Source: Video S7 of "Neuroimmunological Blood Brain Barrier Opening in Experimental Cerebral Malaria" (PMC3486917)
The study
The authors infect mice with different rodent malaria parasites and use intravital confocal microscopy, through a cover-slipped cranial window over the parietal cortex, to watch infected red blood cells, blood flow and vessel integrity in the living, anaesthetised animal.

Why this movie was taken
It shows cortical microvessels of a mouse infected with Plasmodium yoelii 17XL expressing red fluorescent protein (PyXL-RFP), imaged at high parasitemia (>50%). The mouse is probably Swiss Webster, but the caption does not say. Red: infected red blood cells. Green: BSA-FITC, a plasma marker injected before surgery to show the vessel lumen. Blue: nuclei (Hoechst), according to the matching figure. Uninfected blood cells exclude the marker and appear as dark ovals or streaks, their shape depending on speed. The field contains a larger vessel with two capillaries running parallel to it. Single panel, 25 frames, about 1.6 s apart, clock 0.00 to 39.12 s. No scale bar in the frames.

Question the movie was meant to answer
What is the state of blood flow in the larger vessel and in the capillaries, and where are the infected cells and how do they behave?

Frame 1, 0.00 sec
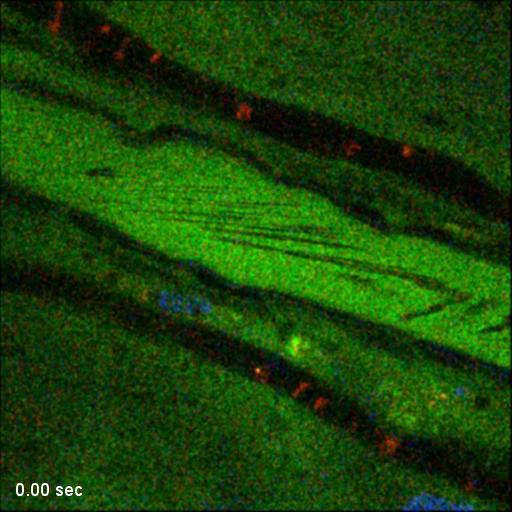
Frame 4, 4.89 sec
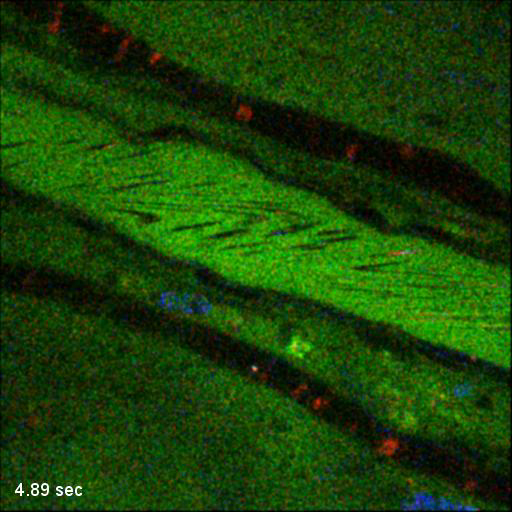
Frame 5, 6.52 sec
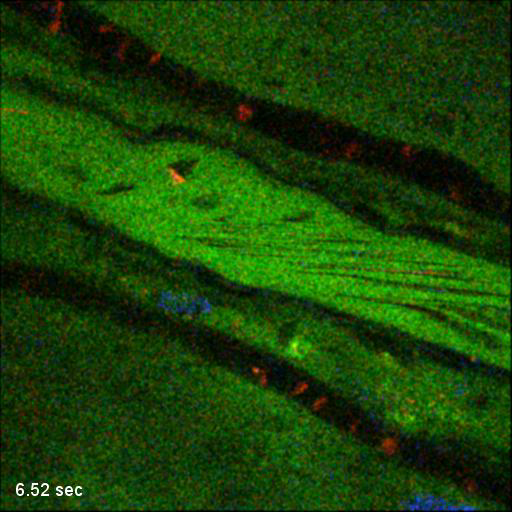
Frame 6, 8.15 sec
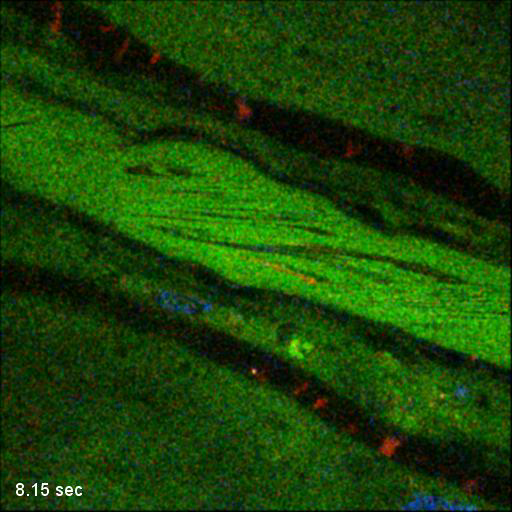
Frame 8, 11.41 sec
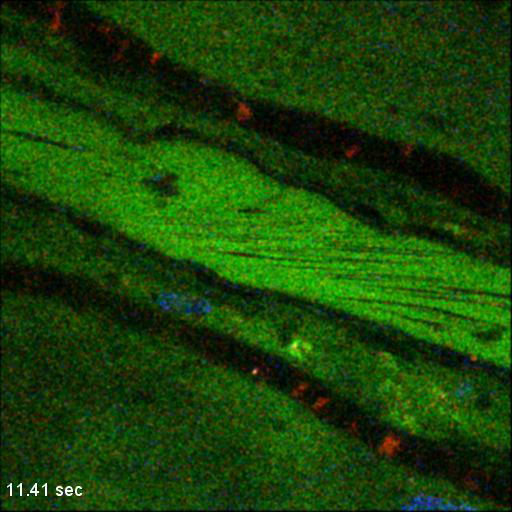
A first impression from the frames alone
Blood in an open, plasma-filled vessel moves to and fro, and the cell column turns almost together. Seen: cell shadows hook, form V shapes or flip tilt within single scans (0.00, 13.04, 24.45 s). Whole groups tilt backward at 3.26, 29.34 and 37.49 s, and cells near the wall and nearer the axis turn at nearly the same scan level (30.97 s). Established: in vessels of this size inertia is small, so flow follows the instantaneous pressure gradient with almost no lag. Inference: the gradient along this segment really inverts, and fluid momentum cannot be the cause. Besides high downstream resistance or brain swelling, the segment could be an anastomosis between two pulsating feeds, where mean gradient is near zero. It could also lead to a blocked bed whose compliant vessels fill and empty. An open lumen could then deliver far less oxygen than its cell speeds suggest.

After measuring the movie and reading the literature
Blood reverses direction in a vessel called fast-flowing
In one open brain vessel of one heavily infected mouse, described by the authors as having preserved fast flow, blood cells switch direction together within fractions of a second in 21 of 25 frames; why, and how much blood still gets through, is not known.

Video S7 shows one open, dye-filled vessel about 16 µm wide between two vessels that exclude dye. The authors call its flow preserved and high-velocity. What could not be tested comes first: there is no heart or breathing record, no map of branches, no uninfected control and only this vessel, so cause and net delivery remain open.

Because the laser draws each frame slowly, a moving cell is smeared into a trace whose tilt gives its direction. Of 615 local slopes, 367 run right and 248 left, and 21 of 25 frames contain both. Field drift is at most 0.4 px. By the same long-streak test, the fast branch of Video S1 runs 131 to 15 one way, against 54 to 45 here. S1 is another parasite and labels the cells differently, so it controls the method, not the disease. The reversal is real.

The reversal is also collective. Different cells crossed within ten rows share direction in 701 of 825 pairs, against 49% by chance, and in 213 of 254 pairs even when far apart across the vessel. The first reader's statement that the column turns almost together is supported, within what one oblique scan can show.

A rhythm is suggested, not established. Agreement returns to 0.77 near 110 rows and falls to 0.27 near 160, and excess fit peaks near 95 rows; that would be roughly 3-4 cycles per second, a plausible heart rate. But the first dip is not below chance, the fit linking all frames failed, and a second slope method showed no clear period. Bends inside single shadows were dropped as a measure because control movies gave more of them from noise.

Inertia is negligible at this size, so the local pressure difference must change sign. Low mean flow with a dominant pulse is the simplest account. Plugging, balanced feeds, low blood pressure, swelling and the window all remain possible. Rightward slopes are more numerous and slightly faster, so some net forward flow probably persists.

The passages and figure examined do not report reversal; Fig S3C hides it. The nearest paper opened, PMC9191662, already shows occasional capillary reversal and heart-locked, radially correlated arteriole flow in healthy mice. What is left is one case in a larger vessel in malaria, and a caution: here, 'preserved high-velocity flow' does not describe the movie.

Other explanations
Artefact or direction:
1. Scan artefact or tissue motion, 2%: walls still, and S1 streaks are one-signed by the same test.
2. Pulsatile one-way flow, 1%: 248 of 615 slopes run backward, above the roughly 10-13% minority in S1.
3. Lanes flowing opposite ways, 1-2%: against, 213 of 254 laterally distant same-row pairs agree.
Timing, given a true reversal: cardiac 50%; respiratory 25%, since the authors note faster breathing in very sick mice; irregular or unresolved 25%.
Reason for near-balanced flow, given a true reversal: plugged bed beyond the vessel 35%; anastomosis between two feeds 25%; window, anaesthesia, low blood pressure or swelling 40%. None was tested. PyXL mice had no measured leakage, mildly against swelling.

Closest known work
Nearest: PMC9191662 (opened, passages): kHz two-photon imaging of healthy mouse cortex; flow in some capillaries occasionally reverses, arteriole flow follows heart rate, and different radial positions are highly correlated. Left as new: repeated reversal in a roughly 16 µm vessel beside blocked ones in a malaria-infected mouse, one case.
PMC7067739 (opened, passages): sustained reversal in rat pial vessels after artery occlusion; not oscillating.
PMC9210743 (opened, passages): children with cerebral malaria; absent or reversed diastolic flow defines terminal intracranial hypertension, and none met it on admission; large-artery Doppler.
PMC4256476 (opened, passages): same group; venous efflux restriction in ECM; no hits for oscillating, pulsatile or to-and-fro flow.
PMC12822393 (abstract opening in search only): microvascular pulsatility and anaesthesia in mice.

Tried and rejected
Global periodogram: no significant peak. Row-window shear contrast: broad 110-150 row hump, no dip below zero of note, free-phase fit rising to the longest period. Within-blob sign changes: rejected as evidence because noisy controls show more of them (S1 72/102, S6 38/52, against 26/79 here). Whole-blob slopes in controls: too noisy. Net flow: not quantified, because detection favours slow cells. 'Along the whole visible length': only partly testable, as each row samples another stretch at another time.

